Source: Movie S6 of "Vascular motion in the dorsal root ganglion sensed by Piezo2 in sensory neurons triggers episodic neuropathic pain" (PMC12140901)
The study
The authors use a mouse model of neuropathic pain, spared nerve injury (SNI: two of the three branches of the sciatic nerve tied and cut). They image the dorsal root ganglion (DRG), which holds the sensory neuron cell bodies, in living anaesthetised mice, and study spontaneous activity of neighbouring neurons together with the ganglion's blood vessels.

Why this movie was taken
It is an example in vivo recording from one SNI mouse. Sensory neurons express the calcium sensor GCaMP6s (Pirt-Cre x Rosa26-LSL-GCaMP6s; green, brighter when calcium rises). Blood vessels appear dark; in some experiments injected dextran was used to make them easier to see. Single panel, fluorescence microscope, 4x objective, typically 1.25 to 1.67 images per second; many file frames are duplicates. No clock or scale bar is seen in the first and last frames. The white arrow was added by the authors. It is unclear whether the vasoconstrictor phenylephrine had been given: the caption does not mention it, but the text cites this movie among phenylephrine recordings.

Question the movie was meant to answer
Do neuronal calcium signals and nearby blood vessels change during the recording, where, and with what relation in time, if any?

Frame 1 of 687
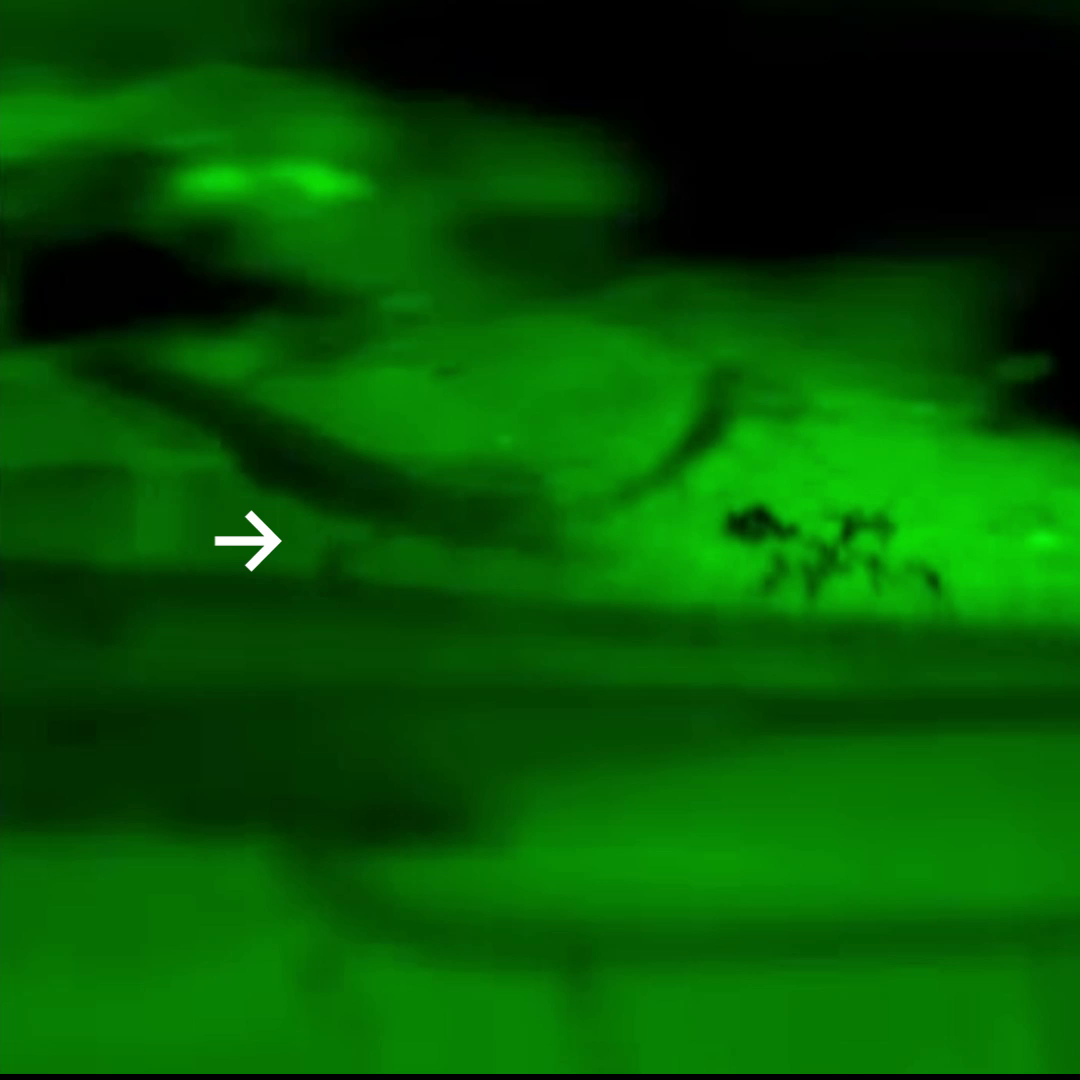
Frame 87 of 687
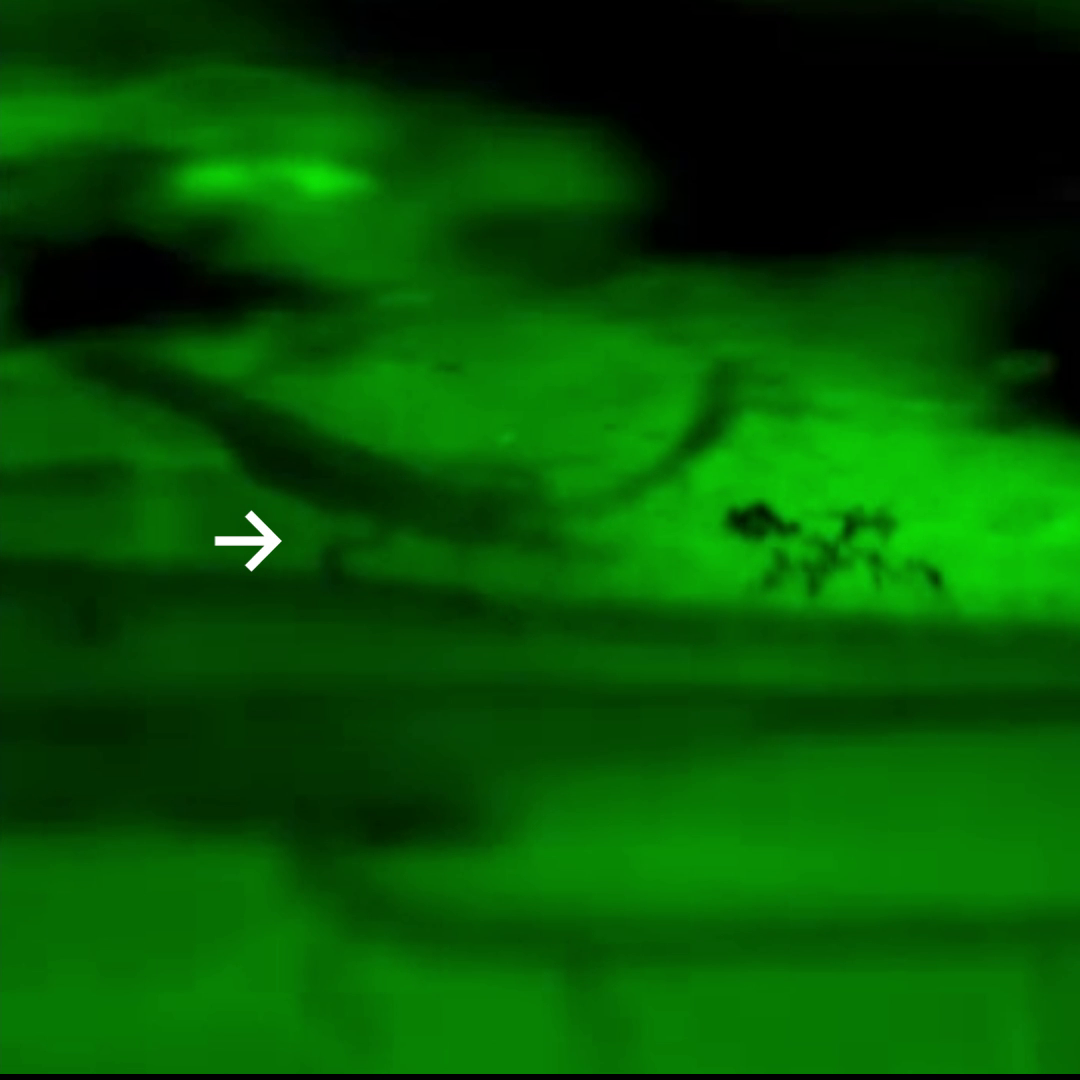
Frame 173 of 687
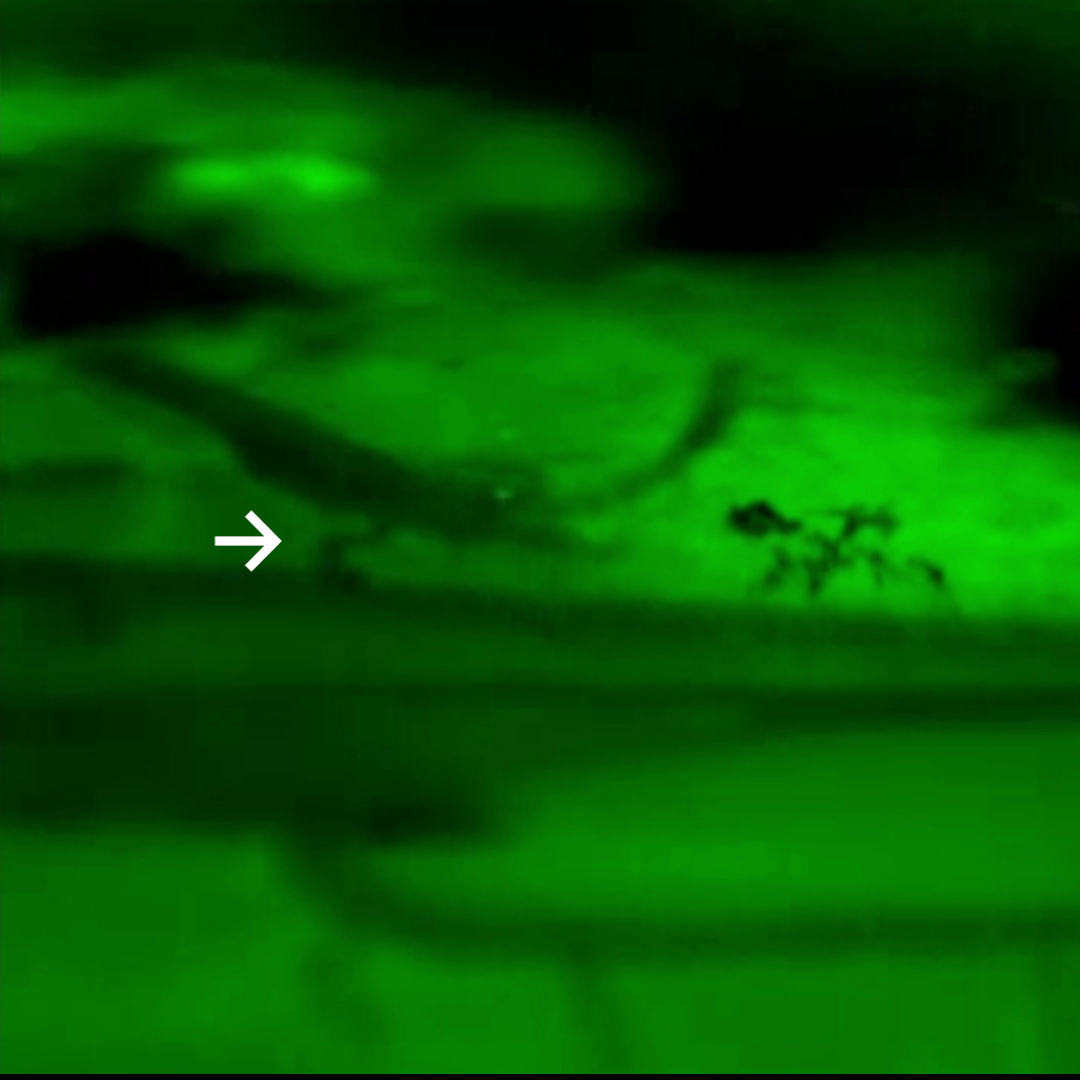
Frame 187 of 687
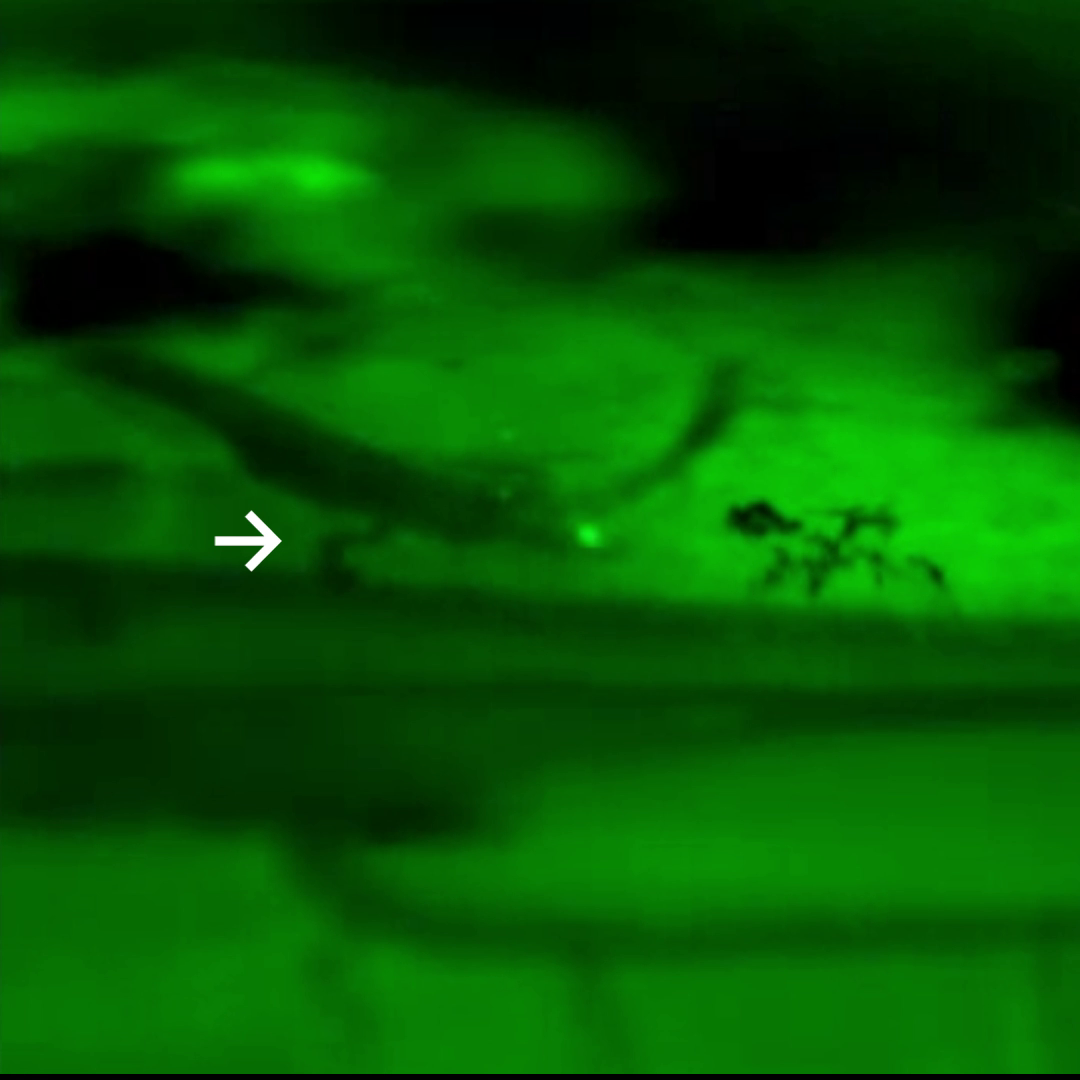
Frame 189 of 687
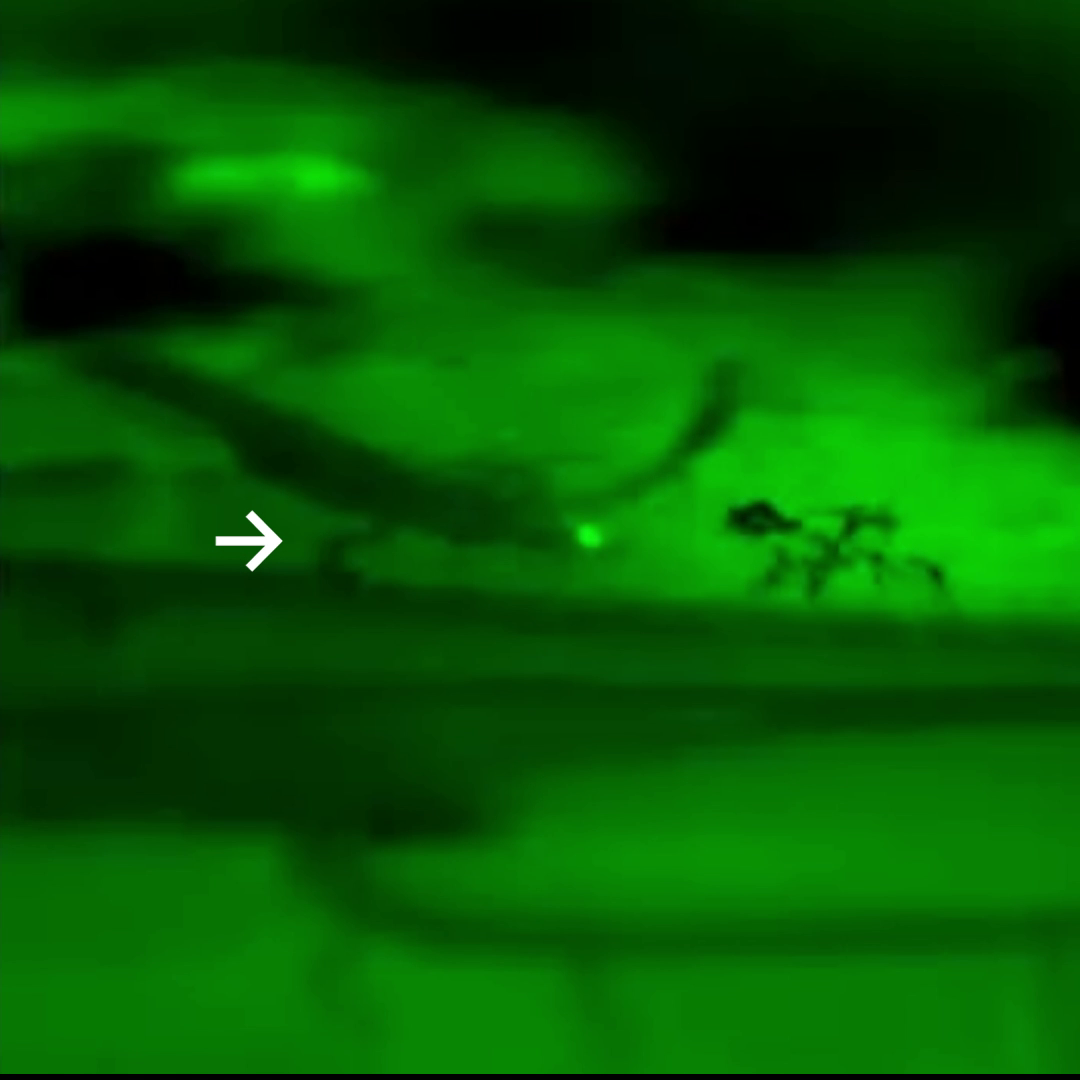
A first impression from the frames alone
Local vessel darkening or displacement before the first neuron fires. The notes record the dark margin lengthening toward the junction from about 63, and the branch's foot broader and darker by about 125. The first soma lights up shortly after, at about 127 to 131. In the sheets the hooked branch is faint at 1 and plainer by 173 to 176. A vessel change ahead of firing would suggest that mural-cell tone, flow or mechanical movement triggers hyperexcitable neurons. Caution: field-wide softening recurs about every 64 frames (189, 253, 317 and so on), which places refreshes near 61 and 125, the very times these vessel steps were noted. The net change looks real, but its step timing may be set by video encoding.

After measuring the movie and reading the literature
Dark blood creeps along a vessel before firing
In this one injured mouse, a dark stream, probably red blood cells starting to flow, creeps along a vessel beside the sensory ganglion shortly before the first nerve cell lights up, as the authors' caption says, but two later streams passed with no firing.

What cannot be claimed comes first. This is one movie of one mouse, its true time base is unknown, and no uninjured recording could serve as a control: in S9 the field is poked and refocused, and the search gave five uninterpretable hits. Cause is untested. Two of the three dark fronts seen here were not followed by new firing.

The reader saw a vessel margin darken, and a hooked branch become plainer, before the first sensory neuron lit up, and suspected the video refreshes. The darkening is real and is a moving front. With drift removed, it starts at frame 57 near the hook side and reaches a point 108 px further at frame 103 (rho 0.997). It moves between the refreshes and hardly changes at frame 61. Tested in sliding windows, this path gave ordered darkening in 7 of 62, in three groups; nine other paths gave none. The hook darkens, from 0.33 to 0.44 and then 0.50, without clear widening. Apparent displacement is whole-field drift.

The first soma rises at 121-123 and the second at 131-133; the large cluster starts near 197-213. So, once, the vessel change led firing.

The likely reading is red-cell-rich blood beginning to flow from the branch along one wall of the larger vessel. Slow bleeding is the main rival. Without labelled plasma the two cannot be separated, and nothing here shows a change of mural-cell tone.

Against a simple trigger, the fronts starting near 281-291 and 601-611 precede silence, and neurons nearer the hook or front do not fire earlier. Those fronts are weaker, and the unguided search found only the first.

Among three other injured movies, the automatic search found no convincing matching front before firing. By eye, in S7, a small curved vessel by the arrow goes from barely visible at frame 140 to plainly dark by 160-198, just before the cluster at about 201. The search missed it, so its negatives are weak. In S3 a side branch looks darker over 601-659, with activity only from about 793. S5 gave one hit on a blurred edge.

The source paper already reports the event: this movie's caption says clustered firing followed the onset of blood flow in an adjacent vessel, and the text counts vascular responses before 24 of 58 phenylephrine clusters. Poking and Piezo2 experiments carry its causal claim (Figure 5). What remains is a measured course for the front and a caution, from one mouse, that such fronts can pass without firing.

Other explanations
1. Slow leak of blood onto the surface or under the dura: about 15%. For: slow creep, darkening at the foot still growing to -0.54 by frame 681. Against: a narrow streak that fades and re-forms as three ordered packets.
2. Video encoding: under 3%. For: refreshes at 61 and 125 are real. Against: front moves between them.
3. Drift or focus alone: about 5%. For: real drift of 2-4 px and thin edge bands. Against: no ordered front on nine other paths.
4. Mural-cell constriction or dilation of the hook: cannot tell; width essentially unchanged.
5. A shared cause (drug, sympathetic discharge, pressure shift) of both flow and firing: not excluded and compatible with the best explanation of the front; it competes only with the causal claim.

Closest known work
Nearest: PMC12140901 (source; passages, Figures 1, 2, 5 and supplement text opened). Same movie, event and order. Left over: the front's measured course, and two later fronts without new firing.
PMC7546852 (passages opened): brain review; arteriole constriction lowers and dilation raises neuronal firing. Same direction, different tissue and mechanism.
PMC7037473 (passages opened): review proposing that pulsating meningeal vessels activate Piezo channels in trigeminal endings. Same idea, no such imaging.
PMC8190257, PMC12339102 (search openings only): brain vessel-to-neuron signalling; not opened.

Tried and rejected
Encoding and drift alone: rejected for the front; drift kept for the apparent displacement. Branch broadening: not supported.
AGAINST MY READING: soma order unrelated to hook or front distance; it relates to distance from the first soma (rho 0.58, p 0.02), which is itself in the set. An earlier estimator gave rho 0.33 at 205-255 and 0.07 at 400-470, and 0.90 at 352-400 with a drop of only 0.085, so I required both order and size; by that rule 205-255 is not a front although a streak is visible.
OTHER MOVIES: S7 0 hits in 43 windows (a check's S7 run was invalid, NaN from a dark last frame; repeated). The detector missed the S7 vessel that is plain by eye, so its zeros are weak. S5 1 hit, a blurred dark edge, not a vessel. S3 2 hits: the lower vessel at 501, unclear, and a small side branch at 601-659 that looks darker and wider, with activity rising only from about 793. S9 (uninjured): 5 hits, but the pipette, refocusing and 65 px measured shift make these uninterpretable; they show the detector is not specific in moving fields.
Frame rate from duplicates: no clear period.

